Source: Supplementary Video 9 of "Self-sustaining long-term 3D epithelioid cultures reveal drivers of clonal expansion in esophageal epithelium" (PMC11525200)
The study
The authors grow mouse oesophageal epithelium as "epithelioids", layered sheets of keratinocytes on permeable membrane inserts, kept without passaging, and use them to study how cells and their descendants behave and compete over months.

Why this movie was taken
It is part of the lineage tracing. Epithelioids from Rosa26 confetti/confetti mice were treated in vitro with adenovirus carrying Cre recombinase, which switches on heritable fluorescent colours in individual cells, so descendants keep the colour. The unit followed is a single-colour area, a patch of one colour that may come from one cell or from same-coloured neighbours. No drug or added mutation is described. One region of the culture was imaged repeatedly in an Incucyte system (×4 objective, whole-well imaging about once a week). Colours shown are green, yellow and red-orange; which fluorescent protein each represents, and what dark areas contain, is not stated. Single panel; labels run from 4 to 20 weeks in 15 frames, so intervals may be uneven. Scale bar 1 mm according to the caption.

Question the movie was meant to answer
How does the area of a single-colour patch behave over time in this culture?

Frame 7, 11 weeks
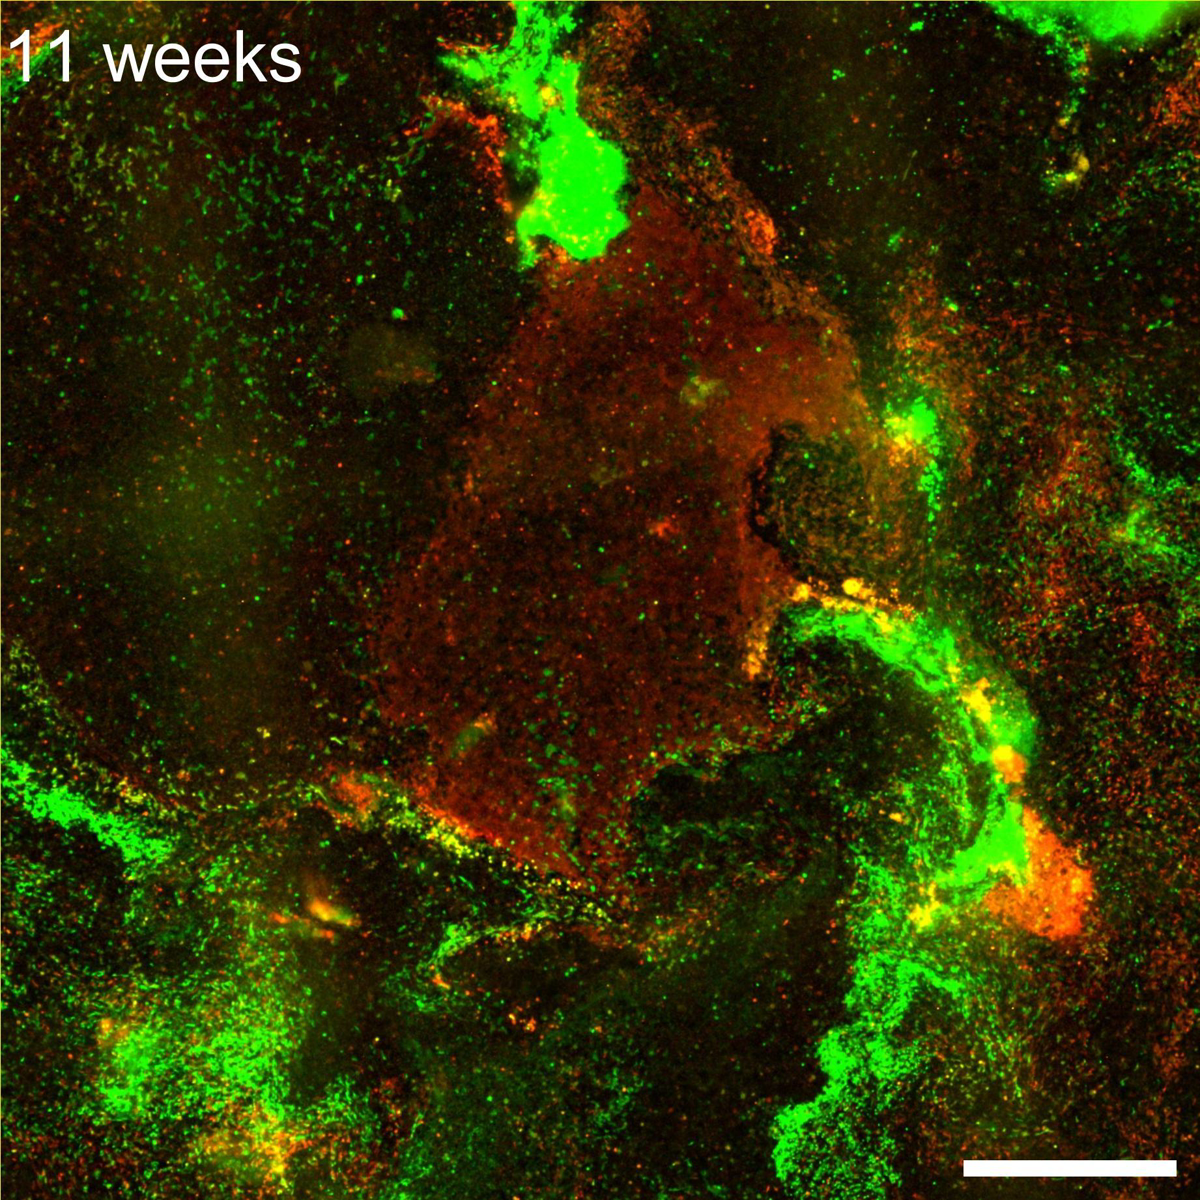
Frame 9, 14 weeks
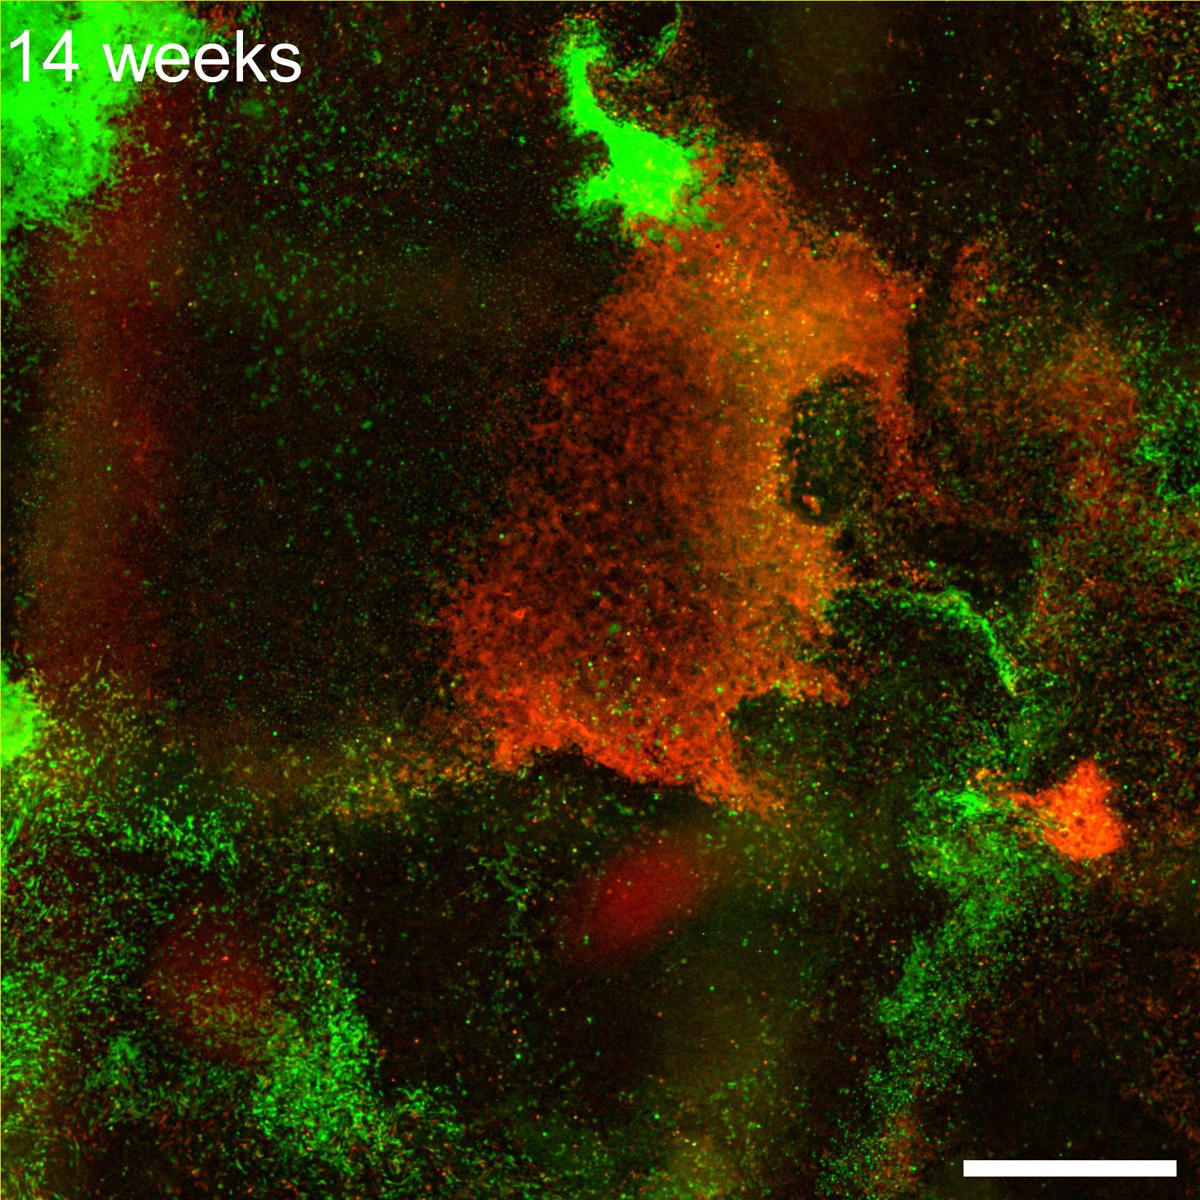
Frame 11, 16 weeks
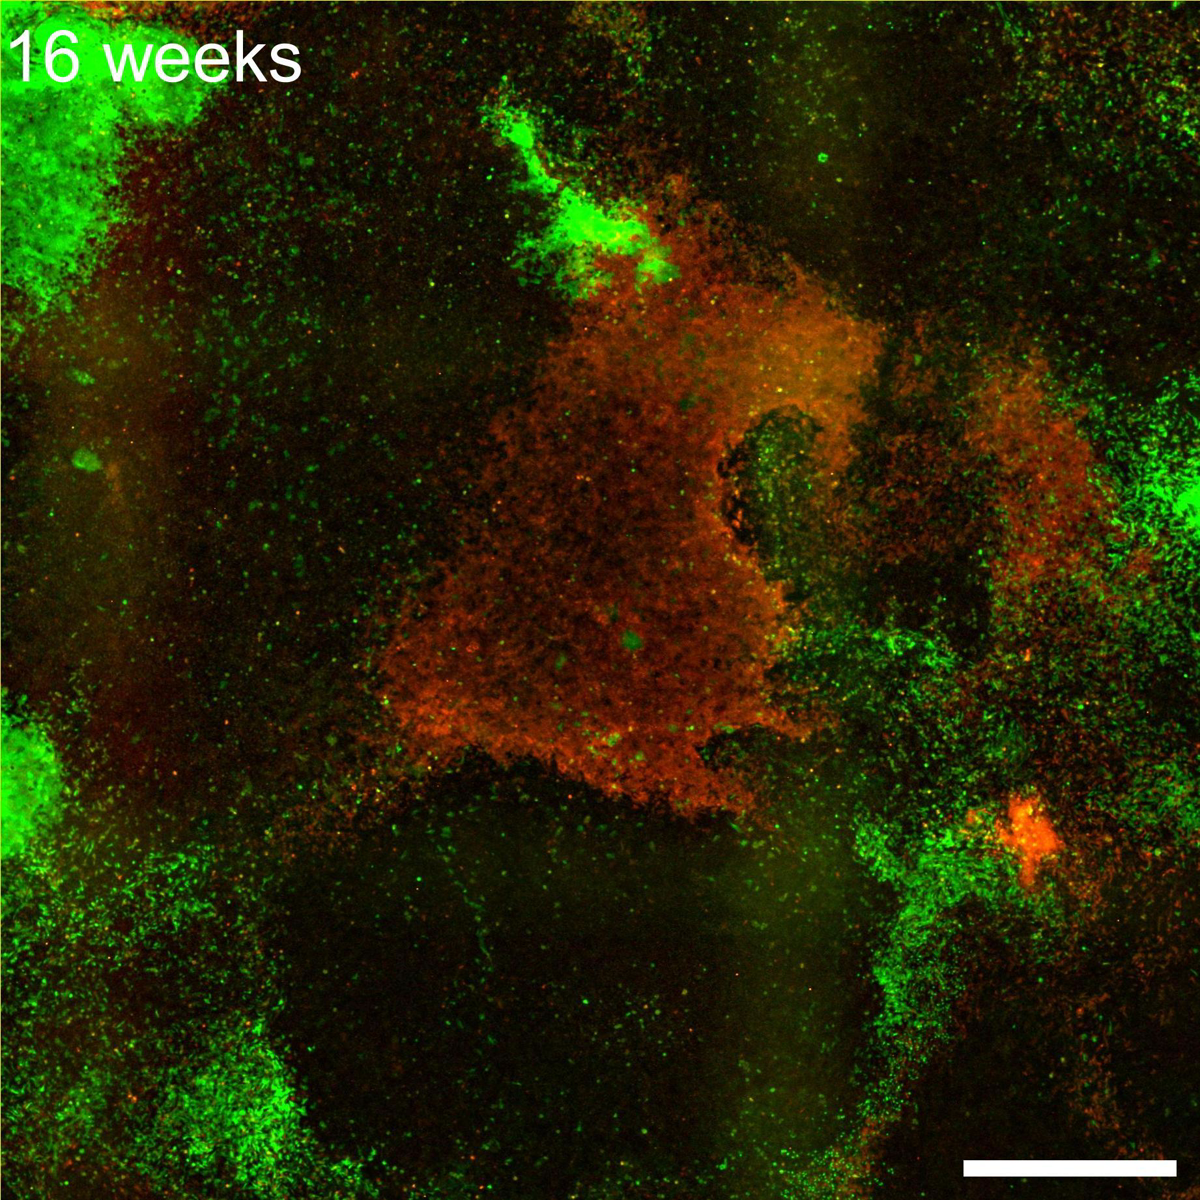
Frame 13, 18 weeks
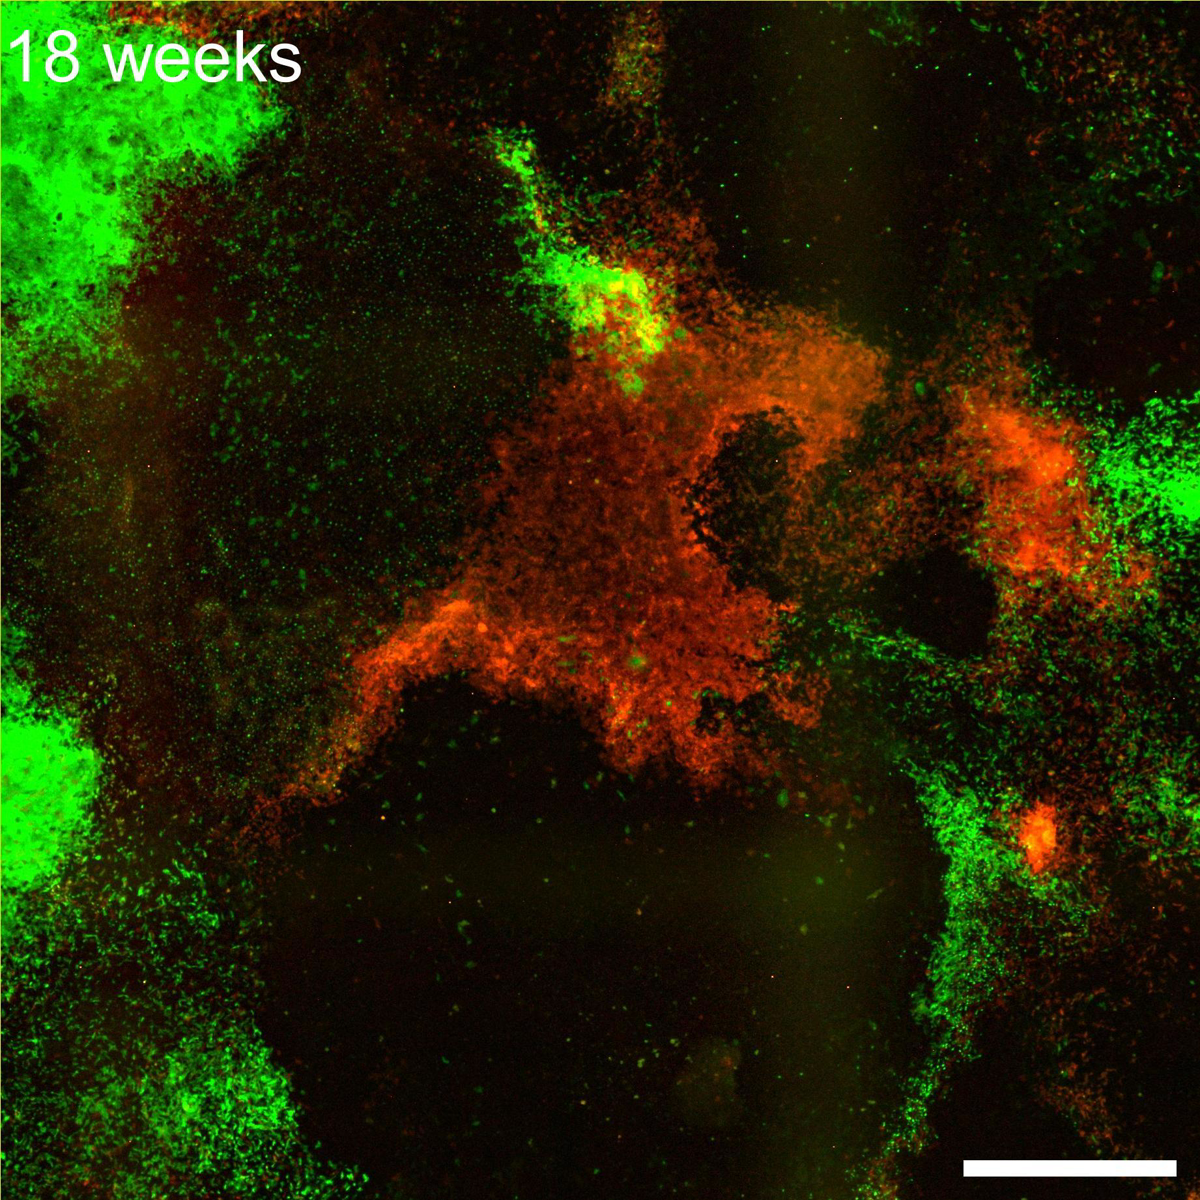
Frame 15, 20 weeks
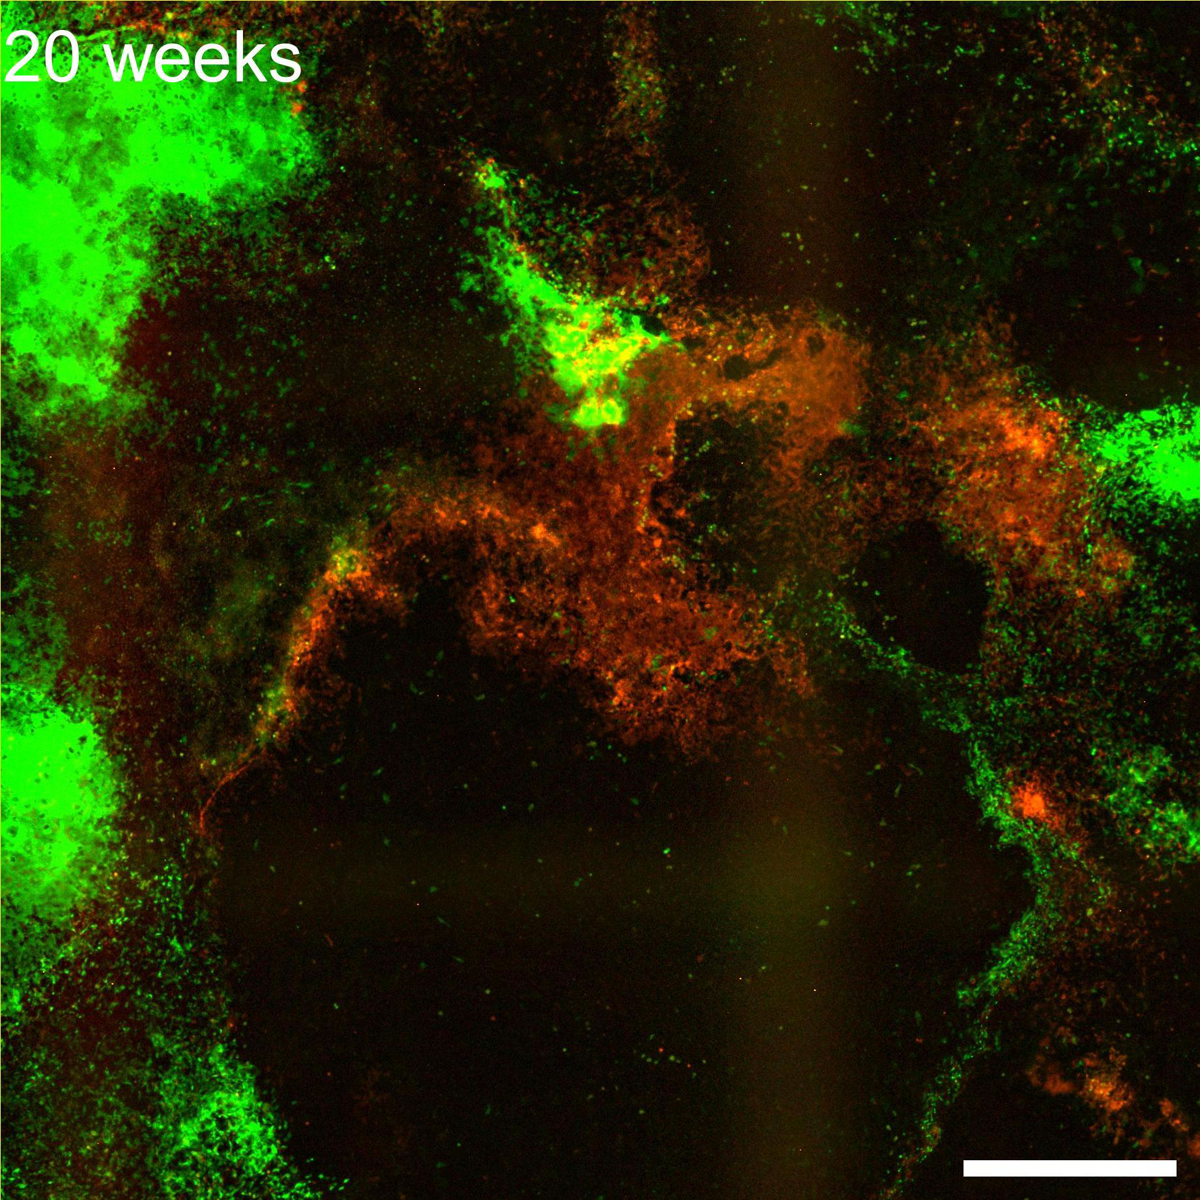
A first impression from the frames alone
A smooth-fronted, nearly label-free territory advances on several neighbours. Seen: from week 14 labelled specks clear below the family; by week 17 a convex arch indents it, and by week 20 the territory is about 3.7 mm wide, bends the right-hand cord outward and has notched the family. Its left front carries a narrow, brighter, mixed-label band with scattered cells gathered outside it. Inference: a rounded front with crowding ahead suggests outward pushing by undisplayed cells, possibly a spontaneously fitter clone, since no mutation was added. Contraction away from thin or bare membrane remains an alternative, because the contents of the dark area are not known.

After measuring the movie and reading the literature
Unlabelled patch spreads and squeezes coloured neighbours
In one film of a months-old sheet of mouse oesophagus cells, one area with almost no colour widened from about 2 to 3.75 mm in six weeks while coloured cells at part of its edge narrowed into a bright band; what fills the area, and what drives it, was not tested.

What fills the dark territory was never imaged, and none of the deciding tests (nuclei, division, genotype, tension) can be run from these movies. What follows rests on one territory in one movie.

The change itself is real. The near-label-free area widens in six of six weekly intervals, from 1.98 to 3.75 mm between weeks 14 and 20; early outlines are fragmentary, so 2.63 to 3.75 mm from week 16 is the sounder figure. The image drifts, so I checked landmarks. The right cord and lower-left green patch separate in four of four intervals, by about 0.56 mm; measured against the left green patch it is only about 0.28 mm, and match scores are moderate. The arch also nears the green patch above the family, partly because that patch spreads down.

Specks inside fall from 102 to 11.5 per mm2. Two of two other dark zones also end lower, irregularly, at 35 and 44. Part of the left front carries a narrow bright band with more green than the family; my brightness comparison used unequal masks and overstates the difference. The edge against the family is ragged.

I prefer general coarsening of unlabelled and coloured domains with some compaction, at about 50%. Near-label-free ground is greater late than early in three of three other long movies, but Video 8 dips, Video 7 levels off and Video 6 falls back after week 20. Video 7 overlaps this field and Video 8 probably shares the well, so at most one movie is independent. The bright-rimmed front has no independent repeat.

A fitter unlabelled clone remains possible, about 22%. The paper found shared clonal mutations, a Notch1 frameshift commonest, in surviving coloured patches. In aged mice, expanding label-free areas are already tied to Notch1 alterations, the nearest paper I opened.

Thin or bare membrane is about 18%. Against it, large wounds close here in about two weeks. For it, the territory has the lowest background of three dark zones, and a thick bright crescent near the site vanished between weeks 10 and 11. Bunching at an edge fits pushing and retraction alike.

The paper prints this sequence in Extended Data Fig. 4d as a grow-then-shrink patch and explains such behaviour mainly by neutral drift. I found no comment on the dark territory. What is left as new is a measured film of one such territory; its cause stays open. Nuclear staining, EdU and sequencing of the dark ground would decide.

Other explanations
1. Fitter unlabelled clone, for example with a pre-existing Notch1 mutation: about 22%. Needs genotype and division rate; neither can be obtained. For: enlargement in 6 of 6 intervals, deepest clearing of 3 dark zones measured, shared clonal mutations including a Notch1 frameshift in surviving coloured patches, spread of spontaneous Notch1 mutants in vivo. Against: nothing here reads fitness, 1 territory only, and the paper samples coloured patches and concludes mostly neutral drift.
2. Thin, detached or bare region with neighbours retracting: about 18%. Needs nuclei and tension direction; neither can be obtained. For: lowest background of the 3 dark zones (R/G 14-15/7-10 against 18-23/13-16, weeks 18-20); a saturated crescent near this site at week 10 was gone by week 11. Seams and haze weaken the comparison. Against: scalpel wounds of about 135 mm2 close in about two weeks, while this area grows for six; sparse cells persist inside; cell density is stable at 4-12 months in other cultures.
3. Reporter silencing as sole cause: about 9%. It explains clearing, not separating flanks.
4. Scaling, drift or splicing: about 1%. Backgrounds are steady and landmark distances change.
Pushing, retraction and neutral growth all allow edge bunching, so the band does not choose between them.

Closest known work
Nearest, opened (passages): PMC9925379. In aged mouse oesophagus of highly induced YFPCreNotch1+/flox mice, expanding areas devoid of, or fully stained for, YFP stood out from a patchwork of small YFP clones; 169 of 180 expanded areas with Notch1-altering events carried a single such event. Same: label-free ground spreading through a labelled patchwork. Differs: in vivo, fixed tissue, known genotype.
Source, opened: PMC11525200. Same sequence, described as grow-then-shrink and explained mainly by neutral drift; follows the coloured patch, not the dark ground.
Opened (passages): PMC8510697, crowding responses in p53 and Notch mutant expansion; simulation.
Abstract only: PMC4848481 (compaction-driven competition in MDCK cells); PMC9439239 (growing unicoloured areas in Confetti oral epithelium).
Left as new: a weekly film and measurement of one near-label-free territory enlarging in an unpassaged culture, with a bright band along part of its edge. Its cause is not new knowledge, because it is untested.

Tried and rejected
Whole-frame registration: low agreement between weeks, replaced by landmark distances. Speck loss as unique to the territory: rejected, 2 of 2 other dark zones also end lower. Red-family area: rejected, segmentation merges neighbours. Video 7 as an independent repeat: rejected, it overlaps this field (template match 0.91-0.98; stitched). Band brightness as a clean measure: rejected, unequal masks. Band and displaced cord as proof of pushing: rejected, retraction also bunches cells. One script returned no output and was rerun in parts. Not done and no calls left: outward drift of specks inside the territory, band brightness with equal masks, cell-scale texture against bare membrane.

